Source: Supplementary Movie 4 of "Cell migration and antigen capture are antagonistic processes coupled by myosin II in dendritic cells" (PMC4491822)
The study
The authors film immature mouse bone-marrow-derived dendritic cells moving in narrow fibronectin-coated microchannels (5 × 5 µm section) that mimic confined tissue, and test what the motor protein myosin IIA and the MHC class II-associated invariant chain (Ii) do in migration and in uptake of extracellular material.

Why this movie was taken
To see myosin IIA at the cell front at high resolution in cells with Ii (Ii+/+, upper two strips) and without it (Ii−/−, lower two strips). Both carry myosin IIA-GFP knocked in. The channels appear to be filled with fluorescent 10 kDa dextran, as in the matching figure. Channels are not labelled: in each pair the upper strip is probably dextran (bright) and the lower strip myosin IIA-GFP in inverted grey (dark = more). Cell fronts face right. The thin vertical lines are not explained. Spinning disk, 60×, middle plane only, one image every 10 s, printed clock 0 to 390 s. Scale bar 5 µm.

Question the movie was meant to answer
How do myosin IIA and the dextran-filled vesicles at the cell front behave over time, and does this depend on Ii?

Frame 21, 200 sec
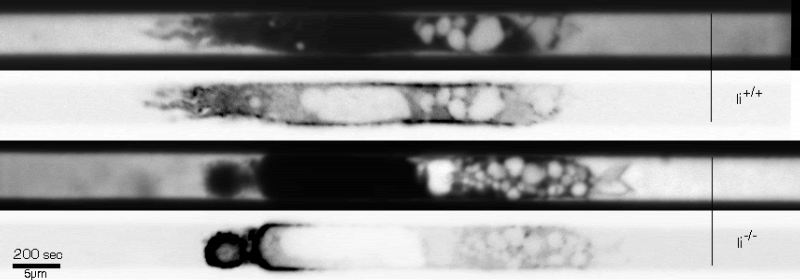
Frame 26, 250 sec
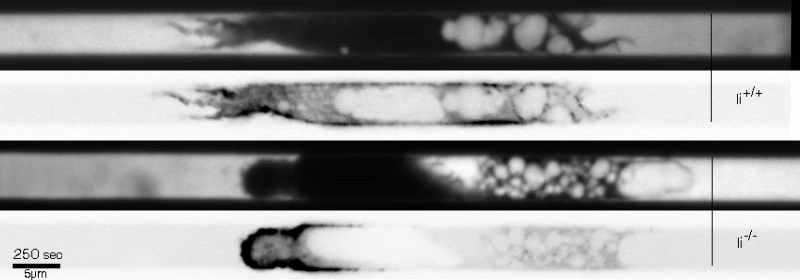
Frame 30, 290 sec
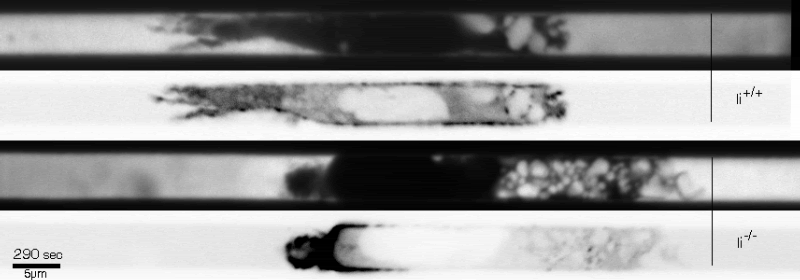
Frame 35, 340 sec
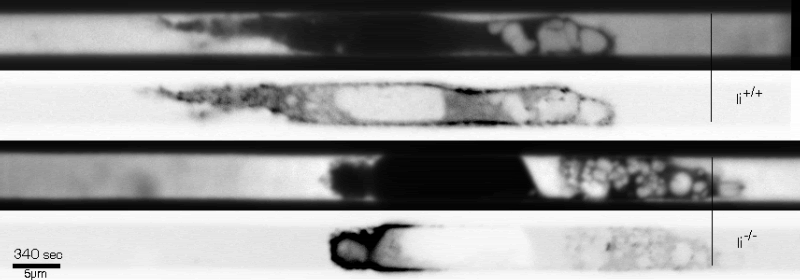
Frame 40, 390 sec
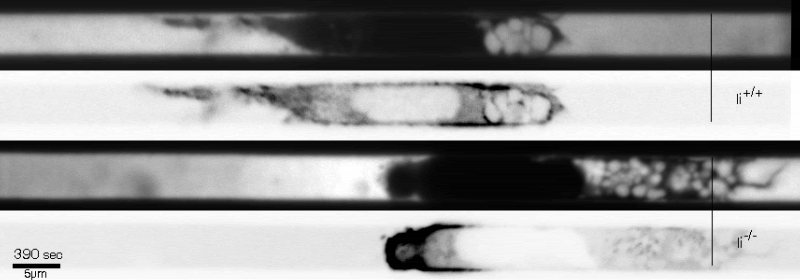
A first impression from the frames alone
The Ii−/− cell separates dim rear fluid from bright front fluid, then the rear fluid brightens after the wedge empties. Seen: at the start, dextran is much dimmer behind the cell than ahead. At a fixed place behind the tail, fluid is mid-grey at 210-240 s, brighter from about 270 s and nearly white by 360-390 s, while the far rear stays dim. Because the place is fixed, uneven illumination cannot explain the rise. It begins as the bright wedge ahead of the nucleus empties (260-280 s) and dextran spots remain along the same wall. Established: small dextran spreads tens of micrometres in water within about 10 s, so a lasting gradient needs continued supply. Inference: the cell is a leaky plug, and fluid taken from ahead may pass beside or through it to the rear. A leak along channel corners outside the plane could do the same without exocytosis.

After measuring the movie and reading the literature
Apparent dye brightening behind cell is fixed shading
In this one cell the dye behind it does not brighten with time: each uncovered place keeps a constant brightness, and the tail simply moves on and uncovers parts of the image that are always brighter.

The proposal was that an Ii-deficient dendritic cell holds dim fluid behind it and bright fluid ahead, and that the rear fluid brightens when a wedge of dye beside the nucleus empties, suggesting passage of dye past or through the cell.

The test that would settle the cause, an image of this channel without a cell or a flat-field image, does not exist. What can be tested is whether the rear brightens. In this one cell it does not.

The far rear is dim (about 150 grey) and the front bright (about 230-254), and the fluid touching the tail whitens as the movie runs. But the tail is moving right. At 36 of 36 fixed positions, once tail and rear blob have left, brightness varies by only 0.4-1.3%, with 20 drifting slightly up and 15 slightly down. The largest drift, +3.5 grey at x=160, is about 2% and not timed to the wedge. Four of four bands show no step while the wedge shrinks from 1851 to 557 px. Profiles from all frames fall on one curve. The first reader probably compared fluid beside the tail at different times, hence at different places.

Why the channel looks dim on the left is inferred. The curve is flat and then about seven times steeper, and is unchanged for 390 s, whereas free 10 kDa dextran should relax over this length in about 10 s (established order of magnitude). The Ii+/+ strip and Movie 3 also have static profiles. I favour uneven illumination or detection, with channel depth or wall-bound dye possible.

Some evidence is weak or contrary. The GFP background follows the profile behind the cell but not ahead (r=0.95 and -0.17). When front-side fluid is compared with later rear fluid at the same pixel, only 3 of 15 positions nearly match, all from one pocket; at 12 the front side is dimmer, possibly from blur, and at none is it brighter. Early front pixels are partly saturated. A modest constant dye difference across the cell is therefore not excluded.

Such separation is real elsewhere. In Movie 5 one Ii-/- cell leaves fluid at 77 where it was 172, which also shows that the method can detect a step. The paper itself shows dextran separated by a clogging cell (Supplementary Fig. 2a). Fig. 5a prints the fixed boundary of this experiment without comment.

Fixed shading that misleads fluorescence readings is well known. The reported brightening is an artefact of a moving tail over a fixed profile and gives no evidence for transfer or leakage.

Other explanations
1. Cell-mediated transfer or leakage raising rear dye at 260-300 s: predicts change at fixed places. 4 of 4 bands change by at most about 1 grey level; the three rises of 2-3.5 grey at x=144-160 are not timed to the wedge. About 1-2%. A leak too small to shift brightness by about 1% is not excluded.

2. A true constant front-rear dye difference hidden under the shading (cell as plug). It happens elsewhere: Movie 5 (1 Ii-/- cell) and Supplementary Fig. 2a. In this movie only one pocket allows a clean same-place comparison, so the test is weak. About 12%. It would not produce the reported brightening.

3. Wall-bound dextran or varying channel depth: static, so it fits; cannot be told from illumination without a flat field. About 15% as a contributor.

4. Bleaching or drift: values flat to about 1%. Excluded as the cause.

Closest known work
PMC4491822 (source, opened): Supplementary Fig. 2a, clogging by a cell separates dextran. Same: dim on one side, bright on the other. Differs: one-sided loading, WT cells, sharp step, no time course.

PMC5472168 (BaSiC, opened): fixed multiplicative shading skews fluorescence quantification, including time-lapse. This is the nearest to the explanation given here. Differs: a correction tool, not microchannels.

PMC9576788 (not opened; opening seen): polarized NHE1 and SWELL1 in confined migration. A lead only.

Left as new: nothing biological; only that this movie's dim rear and bright front follow a fixed profile. Searches did not find a paper on dye passing a cell in a channel, which is not evidence that none exists.

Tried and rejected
Rise at 36 fixed rear positions: none above 3.5 grey. Excess near the tail decaying leftward: none. Change locked to wedge emptying: none in 4 bands. Repeated frames: none. GFP strip as a shading reference: inconclusive (r=0.95 rear, -0.17 front). Same-pixel front-rear comparison: 3 of 15 nearly equal, 12 of 15 front dimmer, 0 of 15 front brighter; weak. My first version leaned on the matching stretch x=320-360 only; that claim is narrowed here.

Movie 5, Ii-/- panel: fluid there brightens along the whole length between 46 and 59 min (about 61-99 to 97-159), around or after the cell leaves view. A different movie, dye and time scale; unplugging or changed supply is possible, untested.

